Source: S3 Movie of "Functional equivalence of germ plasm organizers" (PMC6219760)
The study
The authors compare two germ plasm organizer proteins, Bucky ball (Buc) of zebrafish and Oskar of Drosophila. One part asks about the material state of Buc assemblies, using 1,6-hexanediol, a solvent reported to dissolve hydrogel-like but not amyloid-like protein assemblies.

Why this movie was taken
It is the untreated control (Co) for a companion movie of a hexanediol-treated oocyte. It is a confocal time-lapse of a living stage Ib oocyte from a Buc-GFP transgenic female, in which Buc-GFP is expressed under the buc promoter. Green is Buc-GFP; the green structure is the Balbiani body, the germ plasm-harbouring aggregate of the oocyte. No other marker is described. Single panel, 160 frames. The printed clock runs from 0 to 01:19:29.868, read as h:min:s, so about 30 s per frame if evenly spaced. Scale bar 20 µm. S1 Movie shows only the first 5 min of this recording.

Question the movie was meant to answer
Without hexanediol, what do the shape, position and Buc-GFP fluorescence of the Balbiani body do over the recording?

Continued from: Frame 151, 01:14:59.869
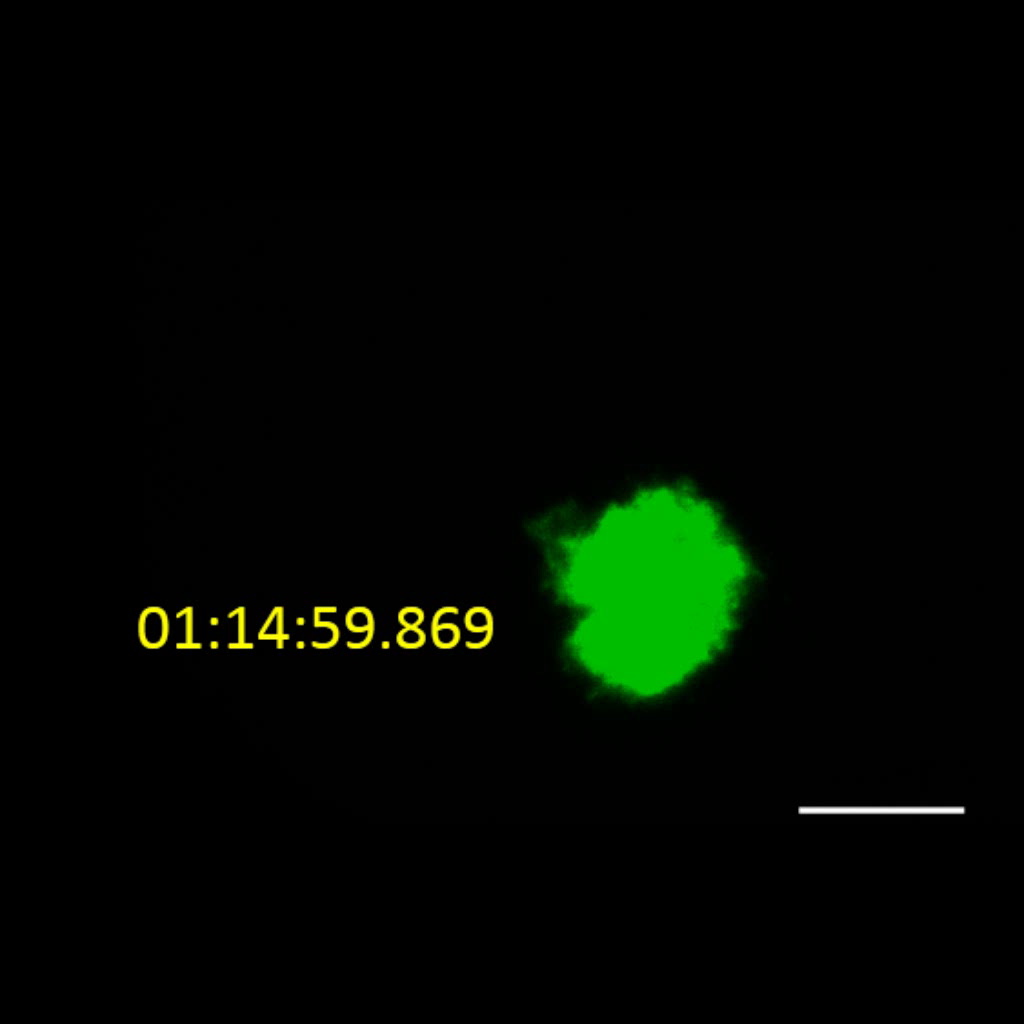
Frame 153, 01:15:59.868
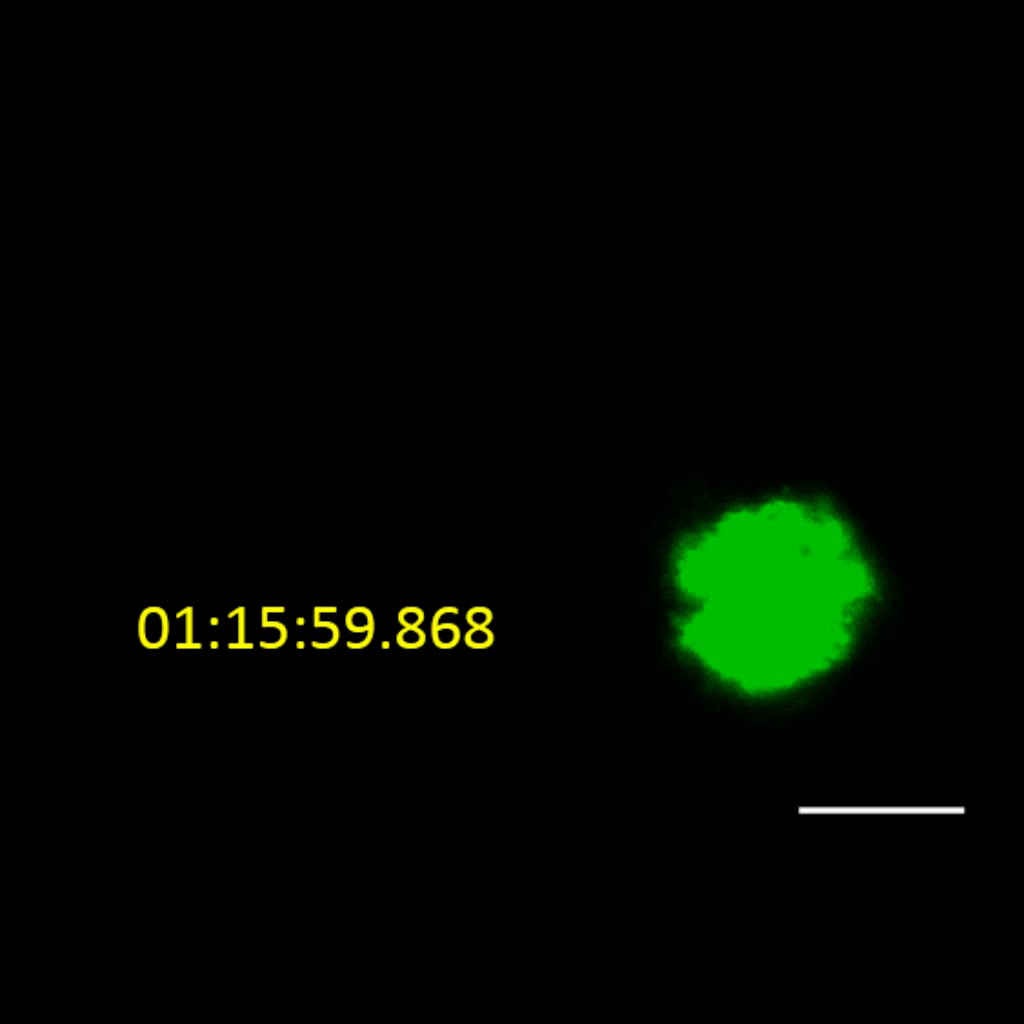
The Balbiani body first turns almost in place, then leaps about 16 µm away from its side lobe in 30 seconds, slightly farther than the last jump. In the first step it moves only 1 to 2 µm while it turns by roughly 9°, in the same sense as the previous turns; the leap adds no clear rotation. Together these turns amount to nearly 30° since 01:13, the largest of the recording so far, yet the outline after them matches the outline before closely. The notch-to-spot line stays about 14 µm long, so the Buc assembly still shows no detectable shear. The faint outer edge turns and then leaps with the body, as expected of a loosely held oocyte rolling, then slipping or being nudged.

The outline becomes about 1 µm shorter and slightly wider with the leap, giving a rounder profile. Because the whole outline is squeezed evenly in one direction while the notch stays open, motion during the confocal scan or out-of-plane tilt is likelier than droplet-like relaxation. The Buc-GFP wisp vanishes while the Buc-poor spot sharpens and another gap appears near the top, so a different slice is probably also in view. No fragments or cytoplasmic Buc-GFP rise indicate release.

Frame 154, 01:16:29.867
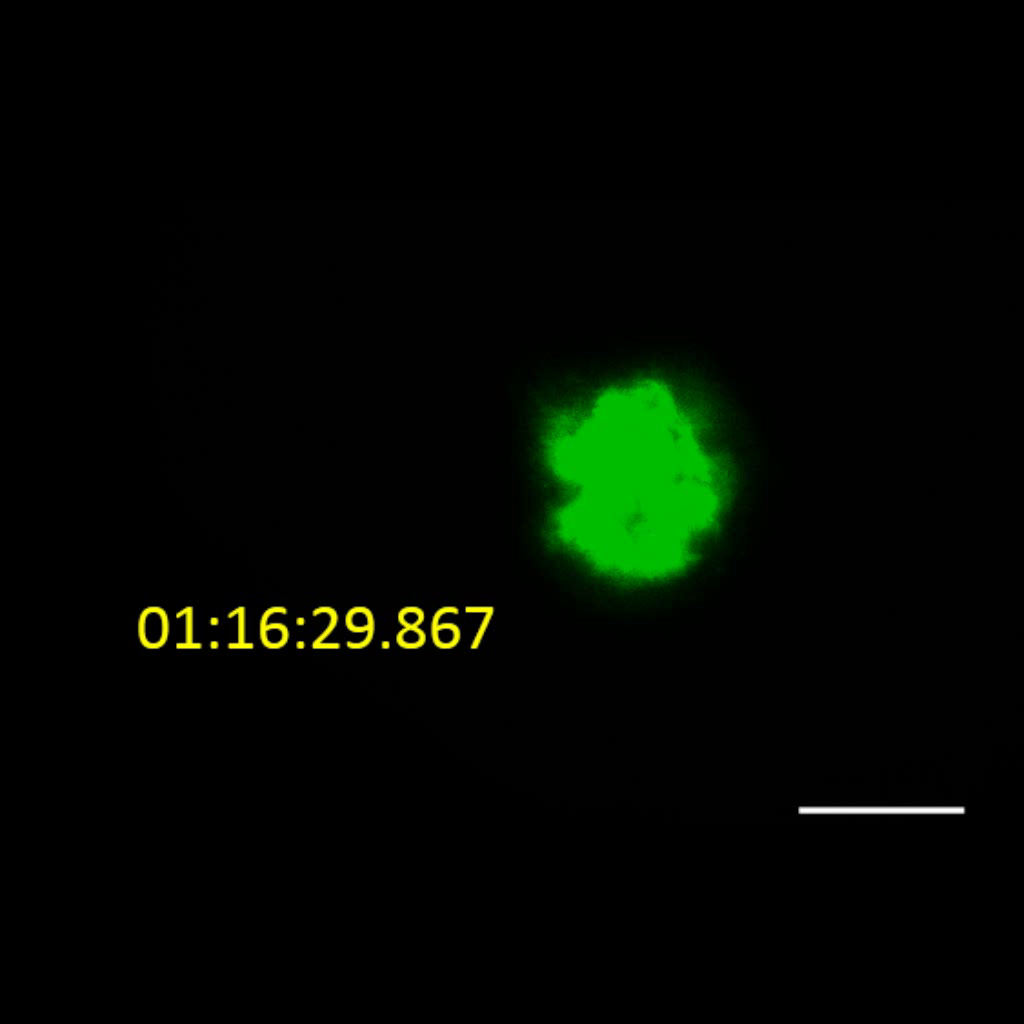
The oocyte probably slips or is nudged again, carrying the Balbiani body about 21 µm in 30 seconds, the largest step so far. The body moves diagonally toward its notched flank and its top, and the faint outer edge shifts sideways by a similar distance.

The whole body stays in view, about 22 by 25 µm, and is still one coherent Buc assembly: the flank notch is open and the lobes on both sides of it remain attached. It is about 2 µm narrower and 1 µm longer than half a minute ago, with no clear turn. So quick a change during so fast a move points to motion during the scan, tilt or brief elastic deformation, not to loss of Buc.

The haze around the body broadens sharply, so the focal plane has probably changed as well. With it, a slight dent in the margin opposite the notch becomes a clear indentation, a Buc-poor patch appears inside the lower lobe, and further gaps line the margin opposite the notch. Their sudden appearance with the jump favours a different slice over local Buc loss. The light beyond the body is mostly this broad haze; no detached fragment or general rise of cytoplasmic Buc-GFP is visible.

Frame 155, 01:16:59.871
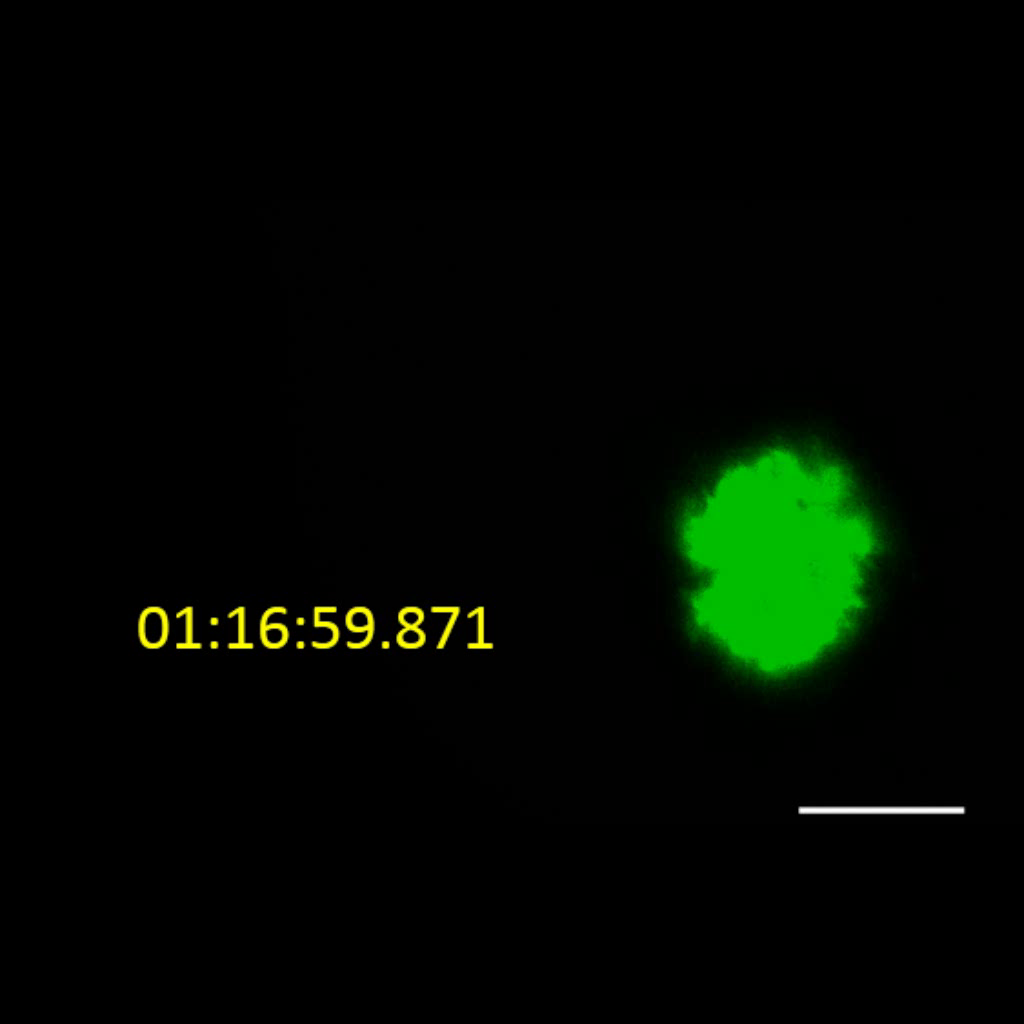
The oocyte probably slips or is nudged back the other way, carrying the Balbiani body about 20 µm in 30 seconds and leaving it only about 4 µm from where it was a minute ago. So fast a reversal does not look like directed transport, and the faint outer edge returns with the body.

The body, still entirely in view, now looks about 24 µm wide and 27 to 28 µm long, some 13% longer along one direction than a minute ago and not wider. Motion of the body during the confocal scan probably stretches it this way; tilt or brief elastic stretching is possible, while droplet-like relaxation would shorten it. The distortion makes any turn of a few degrees uncertain.

The haze remains broad, so focus has not yet recovered. The indentation in the margin opposite the notch becomes shallower, and the Buc-poor patch in the lower lobe has almost vanished. Their fading with the return strengthens the case for tilt or a different slice over local Buc loss, though brief elastic deformation could also reverse.

The notch and lobes persist, so the Buc assembly still behaves as one coherent, slowly relaxing or solid-like body. No fragments or general cytoplasmic Buc-GFP rise are visible.

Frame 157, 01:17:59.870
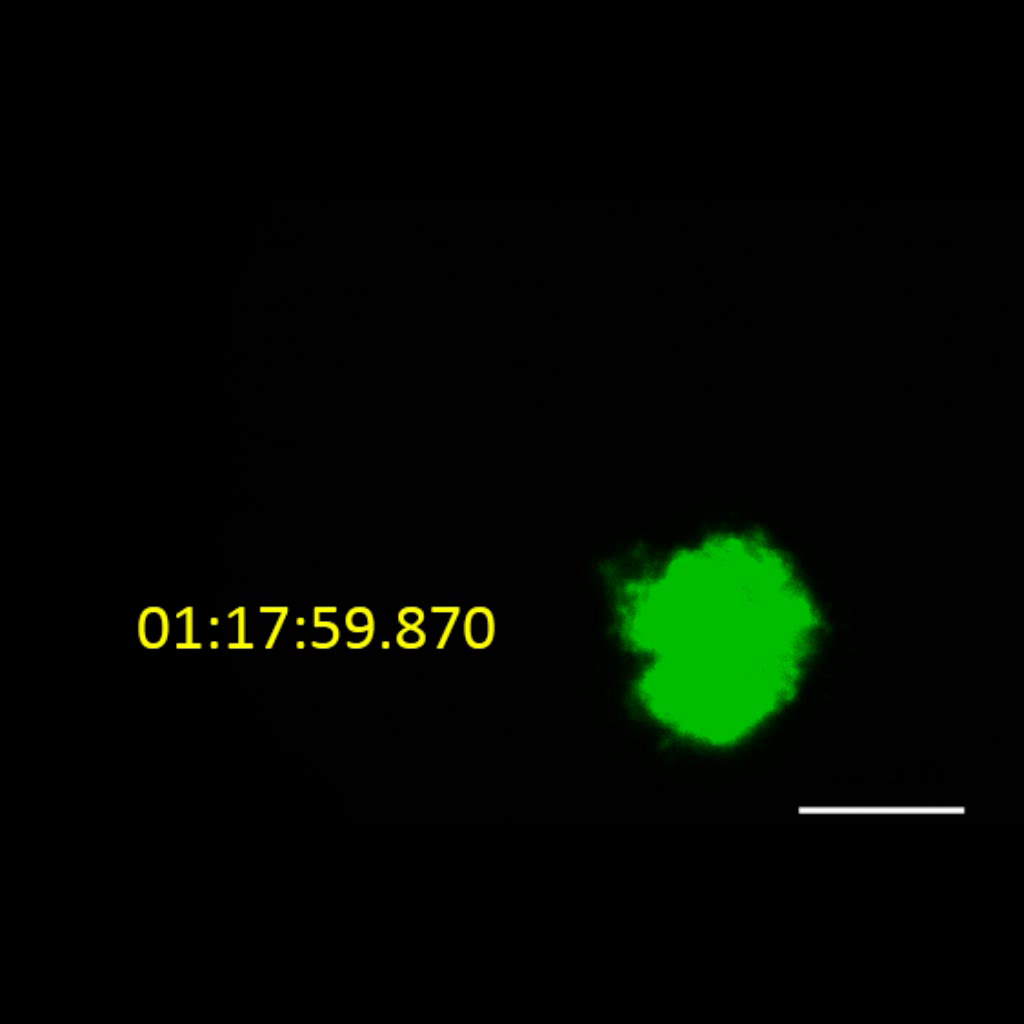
The oocyte probably keeps slipping, now in smaller steps, and carries the Balbiani body about 10 µm away from its top in 30 seconds, then about 5 µm toward its notched flank. The extra length of half a minute ago is gone after the first step, as a scan distortion or brief stretch would be. The body's axes now span about 22 by 25 µm, and its visible area is about 8% below its starting value. Tilt or focus could cause so small a difference, so 78 minutes without hexanediol have brought no clear shrinkage or break-up.

The Buc-GFP wisp returns beyond the side lobe, the opposite margin becomes grainy, and the broad haze around the body gives way to a sharper edge, all with the first step. Together these point to a focus or tilt change rather than new Buc assembly.

A faint Buc-poor spot, perhaps the one followed earlier, lies about 14 µm from the notch and keeps its distance and bearing through the second step. The notch also stays open, so the Buc assembly again moves without detectable shear. No fragments separate and the cytoplasm stays dark.

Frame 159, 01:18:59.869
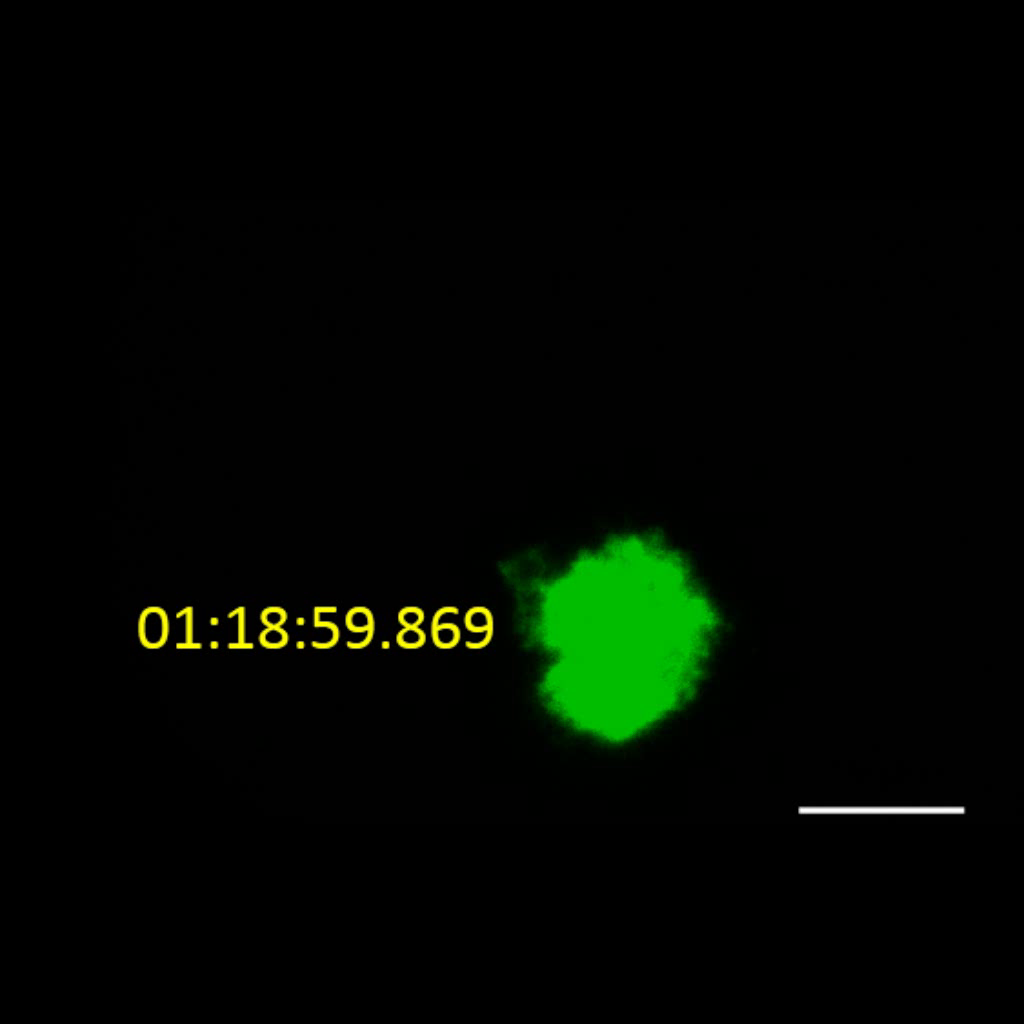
The oocyte probably keeps slipping, but with less travel each step, carrying the Balbiani body about 8 µm toward its notched flank in 30 seconds and then about 4 µm further. Slowing in one direction fits an oocyte coming to rest after a nudge, and the faint outer edge shifts by similar amounts.

The Buc assembly travels without detectable shear. The Buc-poor spot condenses into a clearer dot, stays close to 14 µm from the notch and keeps its bearing; any turn is no more than a degree or two. The Buc-GFP wisp stands out as a thin, patchy loop, joined to the side lobe by a dim fringe. Its tip holds its place relative to the notch to within about half a micron through both steps, making a freely floating fragment unlikely.

The body's visible outline narrows by about 2 µm and loses roughly 9% of its area within this minute, while the haze around the side lobe thins and gaps sharpen in the opposite margin. So quick a change is probably focus or tilt bringing a thinner slice into view, with some scan distortion; minor bleaching or edge loss remains possible. The notch stays open and the cytoplasm dark, so after 79 minutes Buc shows no visible dispersal.

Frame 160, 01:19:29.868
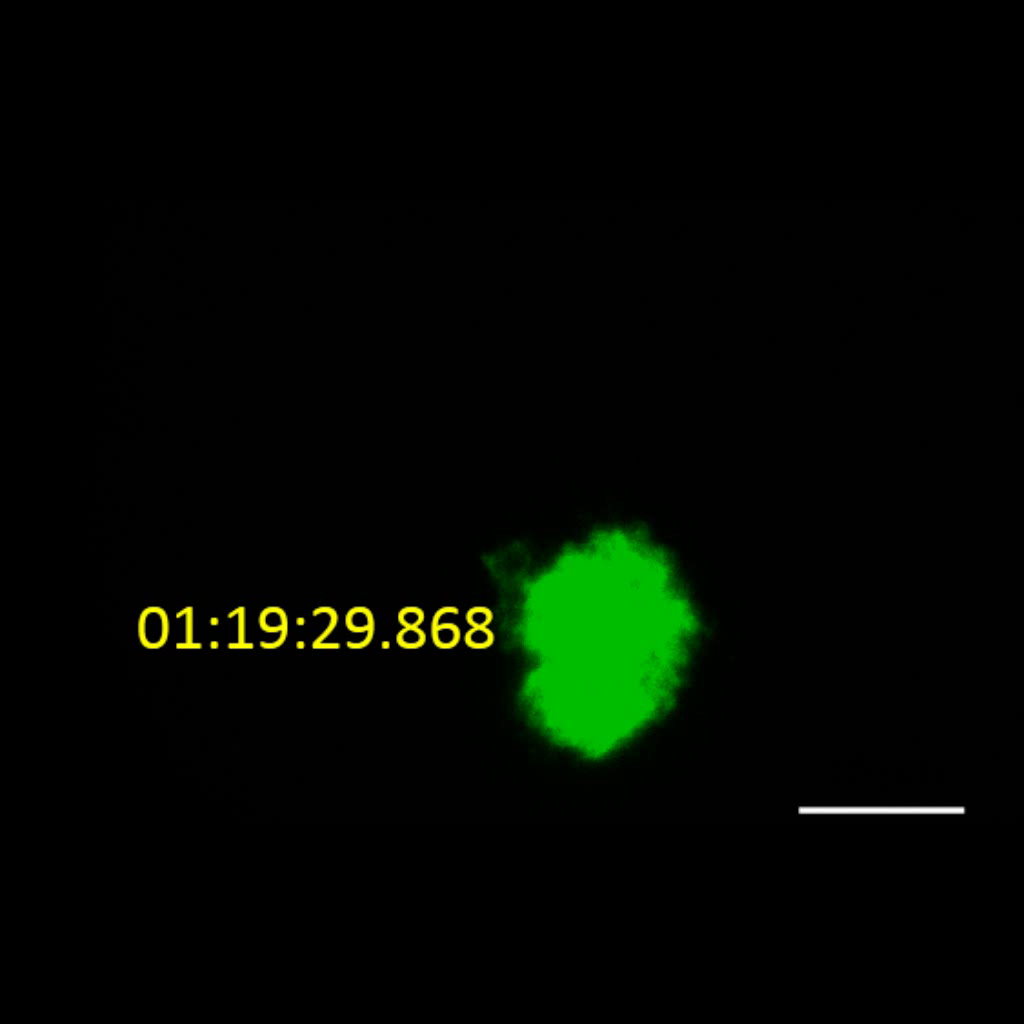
The oocyte probably keeps slipping, carrying the Balbiani body about 2 µm further toward its notched flank, again less than the step before. However, the body now appears about 10% longer, roughly 28 µm, without clear narrowing. Notch-to-spot distance also grows by about 1 µm, and the Buc-GFP wisp stretches similarly along the same axis. Motion during the confocal scan would stretch everything together in this way, as it probably did at 01:16:59; tilt or brief elastic stretching is also possible, while droplet-like relaxation would shorten the body.

Buc-poor gaps near the opposite margin become clearer, probably through focus or tilt, though minor bleaching or local loss remains possible. The notch, lobes and wisp persist and the cytoplasm stays dark. Thus 79.5 minutes without hexanediol leave Buc in one cohesive, unrounded body. That supports a solid-like or slowly relaxing state but does not prove an amyloid one; that depends on the treated oocyte, and clipping hides modest interior dimming.

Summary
The Balbiani body gathers nearly all detectable Buc-GFP of this stage Ib oocyte into one compact aggregate. In other work, it holds organelles and germ plasm RNAs and carries them from beside the nucleus to the vegetal cortex (PMC5605089). Here the Buc assembly stays cohesive for 79.5 minutes. It spans about 23 by 26 µm at the start and 22 by 25 µm at 01:05:29, with about 6% less visible area. A flank notch deepens from about 2 to 2.5 µm over the first 30 minutes instead of rounding off, and is about 3 µm deep at an hour.

The body drifts by a few microns per ten minutes and slowly turns more than 20° in the first half hour. An abrupt roll of about 20° between 31:30 and 33:00 undoes that turn. After 01:05:30 it makes repeated jumps, up to about 21 µm, and turns nearly 30° between 01:13 and 01:15:30. A barely detectable outer edge, more than 40 µm away and probably that of the oocyte or follicle, moves and turns with it, so the whole oocyte is probably rolling and slipping. Marginal detail comes and goes with the jumps and with the width of the haze, pointing to focus or tilt. Some gaps appear more slowly, so mild bleaching or local Buc loss remains possible. No fragment is seen detaching.

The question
The movie answers most of this. Shape: without hexanediol, the Balbiani body stays single and lobed, with no sustained rounding or break-up (00.00000, 32:59.870, 01:05:29.870). The rounder outline at 01:15:59.868 and the longer ones at 01:16:59.871 and 01:19:29.868 accompany movement, so scan distortion or tilt probably explains them. Position: it ends about 21 µm from its start in the field, but the faint outer edge follows its larger moves and turns to within a few microns, so the movie gives no sign of transport inside the oocyte; slow transport of a few microns could be missed. Fluorescence: Buc-GFP persists and the cytoplasm stays dark, but clipping prevents an intensity measurement. In the companion hexanediol movie the body's mean Buc-GFP signal falls by about half within 5 minutes, although a dimmer single body remains for 3 hours; nothing like that fall happens here. Stability alone does not distinguish amyloid from other slowly relaxing states.

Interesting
1. Buc-poor spots lie inside the margin, and two stay 8 to 9 µm apart through the 32:59 roll. They could be organelles held in a stiff Buc matrix. I am fairly sure they move with the body, but unsure what they are. Unclipped z-stacks with mitochondrial and ER dyes would identify them; FRAP would test Buc exchange.

2. A thin Buc-GFP wisp beyond the side lobe, distinct by 42:59, sharpens from a blur as the haze thins, travels with the body and looks like a looped extension at 01:18:59. It could be Buc joining or leaving the body, or Buc on nearby organelles. Attachment is likely, function unknown. Three-dimensional imaging, photoconvertible Buc and correlative electron microscopy could show its connections and direction of exchange.

3. The notch persists for over an hour, suggesting slow relaxation or a structure pressing into the body. Persistence is clear; the cause is not. Labelling nucleus, membranes and microtubules would reveal a neighbour, and indenting isolated bodies would measure relaxation.

